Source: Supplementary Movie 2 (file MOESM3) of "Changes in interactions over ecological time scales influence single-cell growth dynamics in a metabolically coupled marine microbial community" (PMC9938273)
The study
The authors grow two marine bacteria, the chitin degrader Vibrio natriegens and the cross-feeder Alteromonas macleodii, which cannot use chitin or its breakdown products and relies on by-products excreted by the degrader. Single cells sit in a microfluidic "mother machine" fed by a separate batch culture, so they experience the changing medium but cannot alter it.

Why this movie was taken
It is one of four conditions (each species fed by mono- or co-culture). Here wild-type A. macleodii cells are in the chip, and the feeding batch holds only the degrader in minimal medium with 0.1% chitopentaose. Phase contrast, ×100 objective, no fluorescent marker. The single panel appears to be one growth channel (stated size 25 × 1.4 × 1.26 µm). One image every 5 min at room temperature; the printed clock, read as hours:minutes, runs from 00:00 to 39:55. No scale bar; the replicate is not stated.

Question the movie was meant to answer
Do cross-feeder cells grow in medium shaped only by the degrader, when, and how does their growth vary over time and between cells?

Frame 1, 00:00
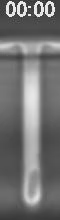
One Alteromonas macleodii cell, a rod-shaped marine heterotroph, sits at the closed end of a growth channel whose other end opens onto flowing medium. The cell takes up nutrients that diffuse in from this flow, and as it grows and divides, its descendants should be pushed toward the opening and eventually washed away. The medium comes from a separate batch of Vibrio natriegens, which secretes chitinases, cuts chitopentaose into smaller sugars and imports them. A. macleodii can use neither the oligomer nor its breakdown products, so it can grow only on what the degrader releases; a related non-chitinolytic Alteromonas grows on acetate, a known by-product of chitin degraders (PMC11325263), and other organic acids, amino acids or, later, material from lysed cells are possible. Because the feed runs one way, the cell reports on the degrader's changing excretions without altering them.

At time zero the degrader has probably barely begun to grow, so usable carbon should be scarce. The cell occupies roughly the innermost fifth of the channel, shows no clear constriction and has no neighbours. It looks pale because the closed end itself is bright in phase contrast, so its tone says nothing about dry mass or starvation. The channel appears only about nine times longer than wide, half the stated ratio, so absolute sizes are uncertain about twofold and I give lengths as fractions of the channel. One frame cannot show whether the cell is dormant, growing or even viable.

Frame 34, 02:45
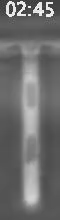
The *A. macleodii* cell is alive and growing. It elongates over the first hour, divides between 00:55 and 01:20, and both daughters then lengthen. At 01:20 two short rods lie next to each other, and together they are about as long as their mother, which fits division better than a second cell swimming in. By 02:45 their combined length is roughly 1.6 times the founder's, implying a doubling time of very roughly four hours. Usable carbon was therefore not as limiting as I first suggested. It could be early degrader excretions, traces in the feed or stored reserves; the first division alone may have completed a cycle begun before the movie.

The mother left the closed end before dividing, and the daughters then separated, one toward the opening, with empty medium between them. Growth pressure cannot explain this, so flagellar swimming or drift is likely. Both cells look fainter at 02:45, but the channel walls fade too, so this is focus rather than lost biomass.

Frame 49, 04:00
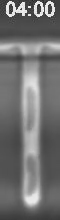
Both *A. macleodii* daughters elongate throughout this interval, and neither has separated into two by 04:00. Their combined length rises nearly 1.6-fold from 03:00 to 04:00, a doubling time near 90 minutes, so growth is more than twice as fast as in the preceding hours. Focus is steady from 03:00 onward, so this is not explained by the blur at 02:45. Accelerating growth would fit carbon accumulating as the degrader excretes more, or cells recovering from lag; the movie cannot separate these.

The sisters differ: the cell nearer the opening lengthens about 1.7-fold, the inner one about 1.4-fold. A nutrient gradient is an unlikely cause, since small molecules should diffuse along a channel this short within about a second, so this is probably cell-to-cell variation, although uneven background brightness along the channel adds some error.

The inner cell drifts toward its sister by 03:00, then sits close to the closed end by 03:10 and largely stays there. That reversal supports swimming or fluid drift over growth pressure. By 04:00 it looks curved, with one flank indented; this could be bending or early constriction.

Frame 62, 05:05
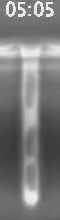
Both *A. macleodii* cells complete a second round of division, making four cells, and one then leaves the channel. The cell nearer the opening separates by 04:15 and the inner one by 04:20, about three hours after their mother divided. They divide at similar lengths despite their different recent elongation, consistent with division being tied to size. The flank indentation at 04:00 may therefore have been early constriction, though it is not a clear septum at 04:10.

The four newborns spread apart, some tilting across the channel at 04:30, and the outermost reaches the channel mouth at 04:35. By 04:40 only three remain, so it has most likely slipped into the flow. With open medium between the cells, swimming or drift explains this better than crowding, so cell number here understates growth.

The remaining outer cell lengthens about 1.3-fold between 04:15 and 05:00, a doubling time of roughly two hours, and the inner pair is not clearly different. Carbon supply is still sustaining growth. Apparent fading at 05:05 reflects focus.

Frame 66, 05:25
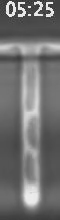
All three *A. macleodii* cells keep elongating and none divides, so carbon from the degrader's medium still supports growth. Between 05:10 and 05:25, when focus is steady, their summed length rises about 1.1-fold, a doubling time of very roughly 80–90 minutes. The outer cell gains most, but the short window, soft outlines and changing brightness near the mouth make this imprecise, so it does not establish a real speed-up over the previous hour. The outer cell is the longest, over a quarter of the channel, about 70 minutes after its birth. It may be nearing division, but shows no convincing septum.

From 05:20 to 05:25 the inner pair shifts together toward the opening by about 6% of the channel length and tilts against opposite walls, while the outer cell's inner pole stays put. The innermost cell leaves medium behind it, so growth pressure did not push it. Swimming or fluid drift is more likely. Because cells nearly fill this narrow, dead-end channel, one moving cell could also drag its neighbour through the displaced fluid.

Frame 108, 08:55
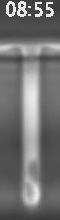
*A. macleodii* keeps growing and dividing, but cells leave the channel so fast that the population shrinks from three to two. The outer cell divides by 05:50 and its outer daughter is gone by 06:00. At 06:25 both inner cells divide and the older outer cell has left; by 06:30 only three of the four newborns remain. From 06:35 to 07:45 their summed length rises about 1.5-fold, a doubling time near two hours; the innermost appears slowest, though the bright closed end blurs its pole. The outermost divides by 08:00, and the middle cell has divided by 08:30, while crowded neighbours tilt and bend.

At 08:45 the long innermost cell has divided, about 140 minutes after its birth, and only one cell is left beyond its daughters; by 08:50 that one is gone too. Crowding may have helped expel cells up to 08:40, but the large empty gap afterwards points to swimming or flow. The two survivors are short, each under 15% of the channel length, because they are newborn, so they do not indicate slower growth. Degrader by-products still support division, and cell loss itself says little about carbon supply.

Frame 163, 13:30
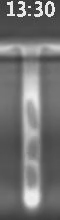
*A. macleodii* keeps growing through repeated division and loss. The two survivors elongate; the outer one divides at 11:05 and the inner by 11:25, roughly 140–160 minutes after their birth and among the longer generations so far. By 11:10 the three cells total just over twice the pair's length at 08:55, a doubling time near two hours, and elongation from 12:00 to 13:15 fits a similar or slightly faster rate. Degrader by-products therefore still sustain growth.

By 11:55 only two cells remain, the daughters of the long innermost cell, whose outer neighbours have left. The outer one divides at 13:20 and the inner at 13:30, when one outer daughter has gone, leaving three cells.

Cells shuttle along the open channel. The outer cell jumps far toward the opening at 09:15 and is back by 09:45. At 11:15–11:20 the long inner cell shifts outward by about a third of the channel, and by 11:25 its daughters lie at the closed end again. Moving out and back within minutes excludes growth pressure; fluid motion or swimming could do it. Cell number stays at two or three for most of this time while biomass keeps being exported.

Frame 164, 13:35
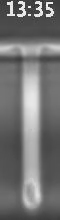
Two of the three *A. macleodii* cells leave the channel within one five-minute interval, so about two-thirds of the resident biomass is lost at once. At a doubling time near two hours, five minutes adds only about 3% length, far too little to push out cells that had open medium ahead of them. Lysis is less likely, because no ghost or debris remains. Swimming or a brief flow disturbance fits better. Two cells leaving together might favour a shared disturbance, but the outer one could simply have left first and cleared the way.

The survivor is most likely the former innermost cell, since cells can hardly pass each other here. It moves about an eighth of the channel length the opposite way, into the closed end, and stays about 15% of the channel long. Its paler body and bright rim come from the bright closed end, not from lost biomass. Growth cannot be judged over this step, and the loss says nothing about the degrader's by-products, but a single lineage now carries the record onward.

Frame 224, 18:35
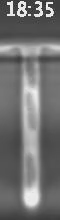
The surviving *A. macleodii* lineage repopulates the channel, giving the cleanest growth record so far because no cell is lost for over three and a half hours. The survivor lengthens steadily and divides at 15:15, about 105 minutes after its birth. Both daughters then elongate at nearly the same rate; the outer one is constricted by 16:55 and has separated by 17:05, while the inner one is long, about a quarter of the channel. Summed length roughly doubles from 15:15 to 16:55, a doubling time of about 90–100 minutes. Degrader by-products therefore still support growth at least as fast as earlier, with no sign of depletion.

By 17:20 one outer cell has left, and the long inner cell divides by 17:30, bringing the count back to three. The innermost then lengthens about 1.4-fold by 18:35. The outermost divides at the channel mouth by 18:30 and one daughter is lost by 18:35, leaving the other close to the mouth.

The survivor lies in the closed end at first, but from 15:10 the cells mostly leave that end empty, with brief returns. An outer cell drifts far out at 15:55–16:05, yet its daughters lie deeper at 16:55. Cell position therefore still reflects swimming or fluid motion more than growth pressure.

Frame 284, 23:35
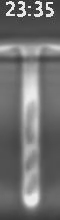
The *A. macleodii* lineage again passes through a single-cell bottleneck and regrows, so degrader by-products still support growth almost a day in. The two outer cells leave together between 18:45 and 18:50, leaving only the innermost. It elongates to over a quarter of the channel length, narrows at its middle by 19:25 and divides at 19:30; its outer daughter is gone five minutes later.

No loss follows. The survivor elongates and divides at 21:30, two hours after its birth. Summed length rises about threefold from 20:15 to 23:35, a doubling time near two hours overall. Most of that comes early: the single cell doubles in about 100 minutes, whereas after 21:30 the pair lengthens more slowly, nearer 140–170 minutes per doubling. This slowing is modest and partly within error from tilt, so a weaker carbon supply is possible but not shown.

The sisters elongate at nearly equal rates and reach similar lengths by 23:20. The inner one then divides at 23:25, while the outer grows past a quarter of the channel without a clear septum. Sharing medium and growth rate, they differ mainly in when they divide.

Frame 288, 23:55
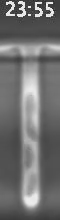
The outer *A. macleodii* cell keeps elongating without dividing, so the degrader's by-products still support growth. It reaches roughly 30% of the channel length, about 1.13 times its length at 23:35, which implies a doubling time of very roughly 100–120 minutes, though its bend and soft outline make that rough. Nearly two and a half hours after birth it is among the longest cells so far. Its inner third swings toward one wall from 23:45 onward, leaving an indented flank near mid-cell. A similar shape at 04:00 preceded division by about 20 minutes, so this may be early constriction with the cell flexing there, but no septum is visible.

Its inner neighbour stays tilted until 23:50, then swings against the opposite wall by 23:55 and moves slightly toward the opening. Motility, fluid motion or steric packing could each explain this; the change in tilt makes its growth uncertain. The innermost cell barely changes. All three cells remain, and the closed end stays empty.

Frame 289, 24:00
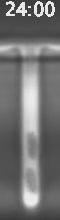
The longest *A. macleodii* cell leaves the channel within five minutes, taking about half the resident cell length with it. To clear the mouth, its inner pole had to travel a little over half the channel. Growth adds only about 3% in this time, so it cannot have pushed the cell out. That distance needs an average of at most about 0.05 µm/s, so swimming or a brief fluid disturbance could easily do it. Lysis is less likely, as no ghost or debris remains. Whether the indented flank was early constriction stays unresolved, because the cell may have left whole or as two daughters.

The two remaining cells are most likely its former inner neighbours, with similar lengths of about a sixth of the channel. Both shift toward the opening, the nearer by 7–8% of the channel length and the innermost by about 3%. A departing cell could have drawn them along through the displaced fluid, although their own motility could do the same. Growth cannot be judged over this step, and the loss says nothing about the degrader's by-products.

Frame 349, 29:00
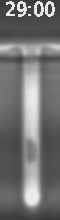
*A. macleodii* completes two more rounds of growth and division but keeps exporting its offspring, so degrader by-products still support growth at 29 hours. The two cells elongate about 1.5-fold from 24:00 to 25:40, a doubling time of two to three hours. The inner divides at 25:50 and the outer by 25:55–26:00, and the outermost daughter has left by 26:05. The remaining three rods lengthen about 1.3-fold from 26:30 to 27:20, a doubling time a little over two hours.

The innermost divides at 27:55 and the middle cell at 28:00, while the outermost leaves; by 28:10 three short residents remain, each at most about 15% of the channel. Division therefore recurs after about 125 minutes, following a generation of about 145 minutes in the inner lineage. That places these hours among the slower ones here, though still without arrest.

From 28:45 one cell remains, the third time the channel is down to a single resident. Because cells can hardly pass each other, it is most likely the innermost. Between 28:20 and 28:50 it shuttles from the closed end outward by more than a third of the channel and partly back, and at 29:00 it has nothing behind it to push. Swimming or fluid motion again fits best.

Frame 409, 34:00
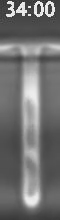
The *A. macleodii* lineage again regrows from a single cell, so degrader by-products still support growth at 34 hours, with no sign of depletion. The survivor lengthens, divides at 30:20, and both daughters then elongate. Resident length rises about 2.7-fold from 29:00 to 31:30 and 1.4-fold from 32:20 to 33:10, each giving a doubling time of roughly 100–110 minutes, faster than in the preceding few hours.

Both sisters divide at 32:00–32:05, only about 100 minutes after their own birth and almost in step. The outermost of the four daughters leaves by 32:10, which explains why total length rises only about 10% between 31:30 and 32:20. All three residents then lengthen, the outermost to more than a quarter of the channel.

That long cell reaches the mouth by 33:40, where it may be dividing, and is gone by 33:50. The outer two lobes at 34:00 are the middle cell finishing division: it is one long rod at 33:50 and still shows touching halves. The innermost cell reaches about a quarter of the channel length and looks bent, with no clear septum.

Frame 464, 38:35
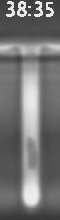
The *A. macleodii* lineage settles into a regular cycle in which one cell grows, divides and loses a daughter, so degrader by-products still support growth at 38:35. The dividing middle cell leaves by 34:10, and the bent innermost cell divides at 34:15; its outer daughter lies far toward the opening at 34:30 and is gone by 34:35. The inner daughter grows to nearly a quarter of the channel length by 35:30 and divides at 36:15. Its outer daughter is gone by 36:35, and the same sequence follows, with division at 37:50 and one cell from 38:10.

Divisions recur after about 120 and then 95 minutes. Elongation implies doubling in about 80–105 minutes, allowing for tilt, so growth and division stay balanced, with no sign of depletion.

The resident itself steps outward abruptly, between 35:25 and 35:30 and again between 36:50 and 36:55, with nothing behind it. From then on its inner pole stays about a quarter of the channel from the closed end. The cell may be wedged or adhering there, so growth could help displace the outer daughter, but it cannot alone clear that daughter across the empty outer channel. Swimming or fluid motion probably completes each loss.

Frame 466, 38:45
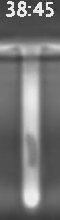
The single *A. macleodii* resident stays in its channel and remains undivided, a little over a fifth of the channel long, with no septum visible. It lengthens only slightly, compatible with the roughly 5–8% expected in ten minutes at the doubling times estimated earlier. But tilt and soft poles make an error of similar size, so this step neither confirms nor challenges continued growth on the degrader's by-products.

The cell does change posture. By 38:40 it lies slantwise, with its outer pole near one wall and its inner pole near the other, and by 38:45 it appears gently curved. Its inner pole still sits about a quarter of the channel length from the closed end. A body that can swing like this is probably not tightly wedged, which weakens that part of my last note. Loose attachment near the inner pole would allow pivoting, as would weak motility or fluid motion, though no attachment can be seen.

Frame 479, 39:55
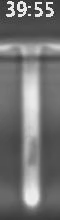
The *A. macleodii* resident completes one more cycle of growth, division and daughter loss, so by-products of the degrader probably still support growth at the end of the movie. The cell elongates steadily from a little over a fifth of the channel length to about 30% by 39:30, and has divided at 39:35, about 105 minutes after the previous division. Its length rises about 1.4-fold from 38:45 to 39:30, a doubling time near 100 minutes, among the faster estimates in this channel. The short step to 38:45 therefore hid growth that was under way.

The inner pole stays roughly a quarter of the channel from the closed end while the outer pole advances, which strengthens the case for loose attachment near the inner pole, though drag could contribute. From 39:45 to 39:55 only one rod of about a sixth of the channel remains, most likely the inner daughter. Its sister had to clear about half the channel within five minutes, so swimming or fluid motion, not growth, probably removed it. In this channel, the cross-feeder grew early and was still dividing after nearly 40 hours.

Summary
*Vibrio natriegens* in a separate batch digests chitopentaose and releases by-products. The medium flows past the channel, where *Alteromonas macleodii* must live on whatever usable carbon arrives. One founder divided at 01:10, and its daughters by 04:20. Growth was slow at first (doubling roughly four hours until 03:00), then more than twice as fast by 03:00–04:00. Three cells nearly filled the channel at 05:25.

Afterwards the lineage kept elongating and dividing while its descendants left. Followed along the innermost cell, it passed through 17 more generations between 04:20 and 39:35, averaging about 125 minutes and ranging from about 95 to 160. Losses reduced it to a single resident at 13:35, 18:50, 28:45 and repeatedly after 34:35, and each time it regrew, except after the last loss, when the movie ends. Departing cells often crossed open medium, so swimming or fluid motion, not growth pressure alone, exported them. The last resident divided at 39:35, leaving one rod by 39:45.

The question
The movie answers it partly. *A. macleodii* clearly grew in the degrader's medium, from the first hours to the end. After the early speed-up, growth never stopped. It was slower around 21:30–28:00 (elongation doubling roughly 120–170 minutes, generations up to 145) and faster after 30:20 (about 80–125 minutes); this modest swing is partly within the error from tilt and uneven brightness. Sisters differed in elongation (03:00–04:00) or only in division timing (23:25), and the cell nearer the opening was not consistently faster, which argues against a lasting nutrient gradient along the channel. Cell loss limits statistics to essentially one lineage. One channel without a carbon-free control cannot show that by-products caused the growth, which compounds were used, or how the degrader's growth phase mattered. Resident number (three at 05:25, one at 39:55) reflects retention, not growth. Absolute sizes are uncertain about twofold, because the channel's visible proportions do not match its stated dimensions.

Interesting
1. Cells abandon the closed end, shuttle out and back (11:15–11:25, 28:20–28:50) and exit within five minutes (13:35, 24:00). This could be flagellar motility, possibly a way to disperse, or fluid pulses. Displacement beyond growth is certain; motility is plausible but unproven. In the companion channel fed by the co-culture, the same species is instead packed into a file of short, tilted cells in the last hours, so such loss is not inevitable. Compare non-flagellated mutants, image at seconds, and track beads to detect flow.

2. The resident's inner pole stays about a quarter of the channel from the closed end from 36:55 to 39:55, while the outer pole advances and the body swings. Loose attachment near one pole could keep a lineage in place while its daughters disperse. *A. macleodii* 27126 can make a sticky exopolymer, but it grew as free cells in acetate minimal medium (PMC11325263). Confidence is low, as drag or channel geometry could contribute. Delete exopolymer genes, vary the flow, and compare other channels.

3. Growth begins within about an hour, when the degrader had probably released little. Stored carbon, carry-over or traces in the medium could fuel it. Strain matters too: strain 27126 can use the chitin monomer N-acetylglucosamine, although a related isolate cannot (PMC11325263), and the strain here is stated not to. Early growth is clear; its source is a guess. Feed cells degrader-free chitopentaose medium, stain storage granules, and measure excreted metabolites over time.

